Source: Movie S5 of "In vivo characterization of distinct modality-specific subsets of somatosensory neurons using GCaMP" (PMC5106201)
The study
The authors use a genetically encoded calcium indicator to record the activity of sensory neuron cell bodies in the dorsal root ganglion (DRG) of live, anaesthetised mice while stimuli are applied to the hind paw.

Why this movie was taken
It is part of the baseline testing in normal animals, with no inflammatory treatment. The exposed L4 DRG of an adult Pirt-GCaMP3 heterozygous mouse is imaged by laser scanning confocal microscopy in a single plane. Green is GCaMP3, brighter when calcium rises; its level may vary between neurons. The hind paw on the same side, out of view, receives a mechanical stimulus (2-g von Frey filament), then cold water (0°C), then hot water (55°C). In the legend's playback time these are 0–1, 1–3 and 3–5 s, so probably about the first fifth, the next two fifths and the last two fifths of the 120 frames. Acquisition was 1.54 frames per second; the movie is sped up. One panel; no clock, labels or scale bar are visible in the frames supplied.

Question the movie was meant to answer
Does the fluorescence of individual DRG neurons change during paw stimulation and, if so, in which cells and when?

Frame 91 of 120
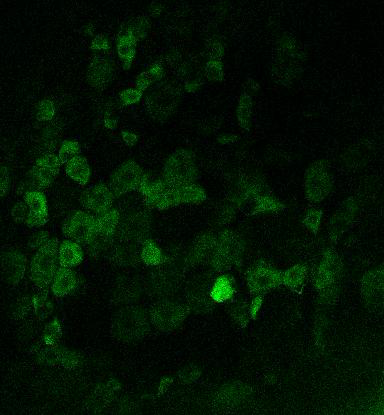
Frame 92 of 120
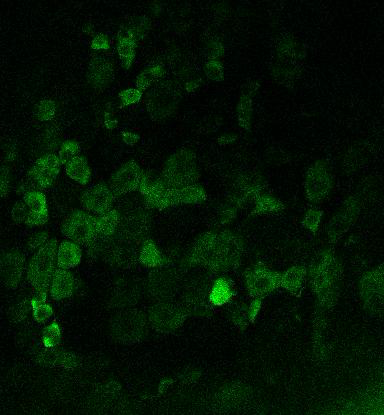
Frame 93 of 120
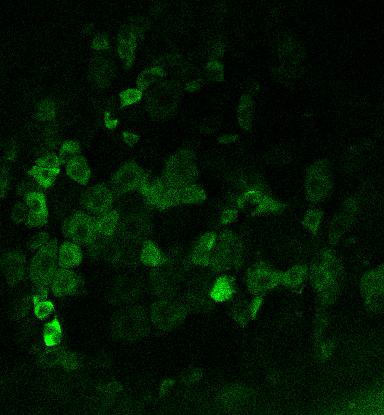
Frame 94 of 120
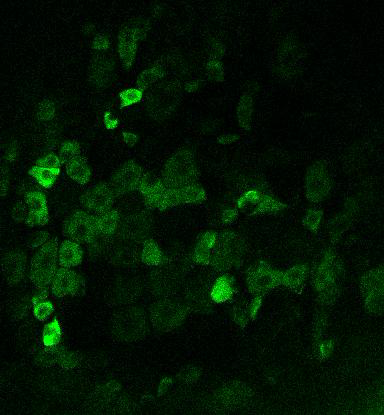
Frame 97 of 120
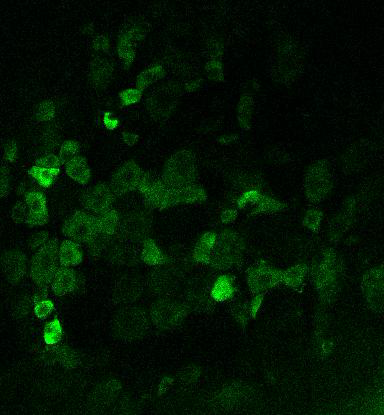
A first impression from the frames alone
Neighbouring heat responders switch on together, hold an unusually long plateau and fade together. Seen: both somata go from faint to bright over frames 91-93, stay bright past frame 106, and fall in parallel over frames 113-120. The other heat responders have mostly lost half their rise within 3-8 s. The somata just above the pair stay dim, which argues against movement alone. Known: neuron-neuron or neuron-glia coupling has been proposed for adjacent DRG cells, mainly after injury or inflammation, so a tightly matched pair in an untreated animal deserves a test. Inference: overlapping receptive fields of one nociceptor class, shared slow calcium clearance, indicator saturation or local coupling could each explain it.

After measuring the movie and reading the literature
Two neighbouring heat-sensing neurons respond unusually long
In one normal mouse given one hot-water trial, 2 of 12 heat-responding profiles, lying side by side in the sensory ganglion, stayed lit about twice as long as the next longest or more and faded almost identically; why they match was not tested.

Deciding tests come first: this field has one heat trial, no spikes and no blocker, so whether the two cells are driven separately cannot be tested here.

Seen. When hot water reached the paw of an untreated mouse, twelve profiles brightened. Two small neighbours (2 of 12) stayed above half-maximum for 14.9 s; the other 10 lasted 3.2-8.4 s. Their traces are the most alike of 66 pairs, or second with fixed discs. Drift, clipping and spill-over do not explain this. The "plateau" is a slow sag with a knee near frame 110.

Simultaneous onset is uninformative: 12 of 12 began within about three frames.

Evidence for separate drive. A third profile touching the upper cell was up for only 3.9 s, even in a region kept clear of that cell. Small fluctuations of the pair do not co-vary; shared ones of 4-5% of peak would have been seen, 1% would not. Well-separated cells with long responses occur after PGE2 and FCA. None of 148 neurons was dye-coupled in three-month mice.

Evidence against calling it ordinary. In untreated tissue, 2 of 17 heat profiles last this long, and both are this pair; S7's longest is 11-11.7 s. The pair match each other (RMS 0.033) better than 14 of 14 distant pairs of longer-responding cells in S6-S8 (0.092-0.421), so the first reader's refuting outcome was not obtained. Those comparison movies are noisier and two are inflamed. S8 shows nearer cells to be more alike, although shared light could do that. The two slowest of twelve lie this close with chance 3/66, post hoc.

Explanation, inferred: two slowly adapting heat nociceptors of one kind, side by side, following the same skin temperature, about 65%. Slow clearance or indicator saturation, about 20%: their late fall (5.6 and 6.4 s) is slower than in 9 of 9 other fitted profiles (1.7-4.7 s), but equally bright cells decay fast and a 6 s clearance alone does not give the long sag. Local coupling, about 10%, is unsupported but not excluded.

Literature. The source paper does not discuss pairs or duration in the parts read; Fig 2D plots one longer heat response among four, in separate cells. The nearest opened paper reviews coupling after injury in this mouse line; its primary source was unreadable. What is new is a single matched pair of unknown cause. Repeat trials, toe-by-toe heating and a gap-junction blocker would decide. Interest is low.

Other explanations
(1) Slow calcium clearance or indicator saturation in both cells: about 20%. For: their late fall is the slowest measured (5.6 and 6.4 s against 1.7-4.7 s in 9 other fitted ROIs; one ROI gave no fit); the paper notes slow GCaMP3 off-kinetics; sag then knee could be a compressed peak. Against: equally bright A96, B120 and C175 are above half for only 3.2-5.8 s, and a 6 s clearance alone does not give a 28-35 s sag, so continued calcium entry or compression is also needed. (2) Local coupling (gap junction, glial or chemical): about 10%. For: adjacency, best-matched shape, tighter than 14 of 14 distant long pairs; cross-excitation reported in intact and injured rats (title in the reference list), neuron-neuron interaction in mouse DRG in vivo enhanced by injury. Against: brief contacting profile, no leader at 1.54 Hz, no shared fast fluctuations, mixed neighbours elsewhere, dye data. Slow or weak coupling is not excluded. (3) Focus shift or swelling: about 3%; one-frame jump at 91, but stable neighbours. (4) One cell cut twice or spill-over: about 2%; dark gap and two outlines argue against.

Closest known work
Nearest opened paper: PMC5799123 (matched passages), a review saying gap-junction neuron-to-neuron coupling was seen in Pirt-GCaMP3 mice after injury. Same: mouse line, neighbouring DRG somata active together. Differs: injury; no heat duration. What is left as new: one matched long-lasting pair in an untreated mouse, cause unknown. The primary paper, Kim et al. 2016 (PMC5017920), could NOT be opened. PMC9916822 (opened, passages): 0/148 neurons coupled at 3 months, no neuron-neuron dye coupling at any age; it also cites in vivo interactions merely enhanced by injury, which speaks against calling coupling absent in normal mice. PMC4549732 (opened, passages): cross-excitation in a nerve-injury model. PMC5898788 (opened, passages): L4 GCaMP6s imaging with heat; no pair analysis in passages seen. PMC11058805 (opened, passages): awake L4 imaging; no neighbour analysis in passages seen. Search covered titles and abstracts of open papers only.

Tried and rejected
Drift, clipping and spill-over checked and insufficient. Fast residual correlation: null, limited power. Leader-follower: same threshold frame, not resolvable. Distance against trace similarity: S5 rho 0.06 p 0.61 without U-L, 0.21 p 0.09 with discs; S7 0.39 p 0.26; S8 0.37 p 0.005; S6 0.14 p 0.004. The S8 and S6 trends go in the direction of like neighbours and against my reading, but pairs are not independent and nearby discs share light. Neighbours 14-36 px apart: S8 5 pairs, ranks 1, 4, 8, 15, 25 of 55; S6 7 pairs, ranks 46-328 of 406; S7 1 pair, possibly one cell twice. My earlier draft called long responses ordinary in S7 and gave coupling 7%; the counts did not support that and both are changed.

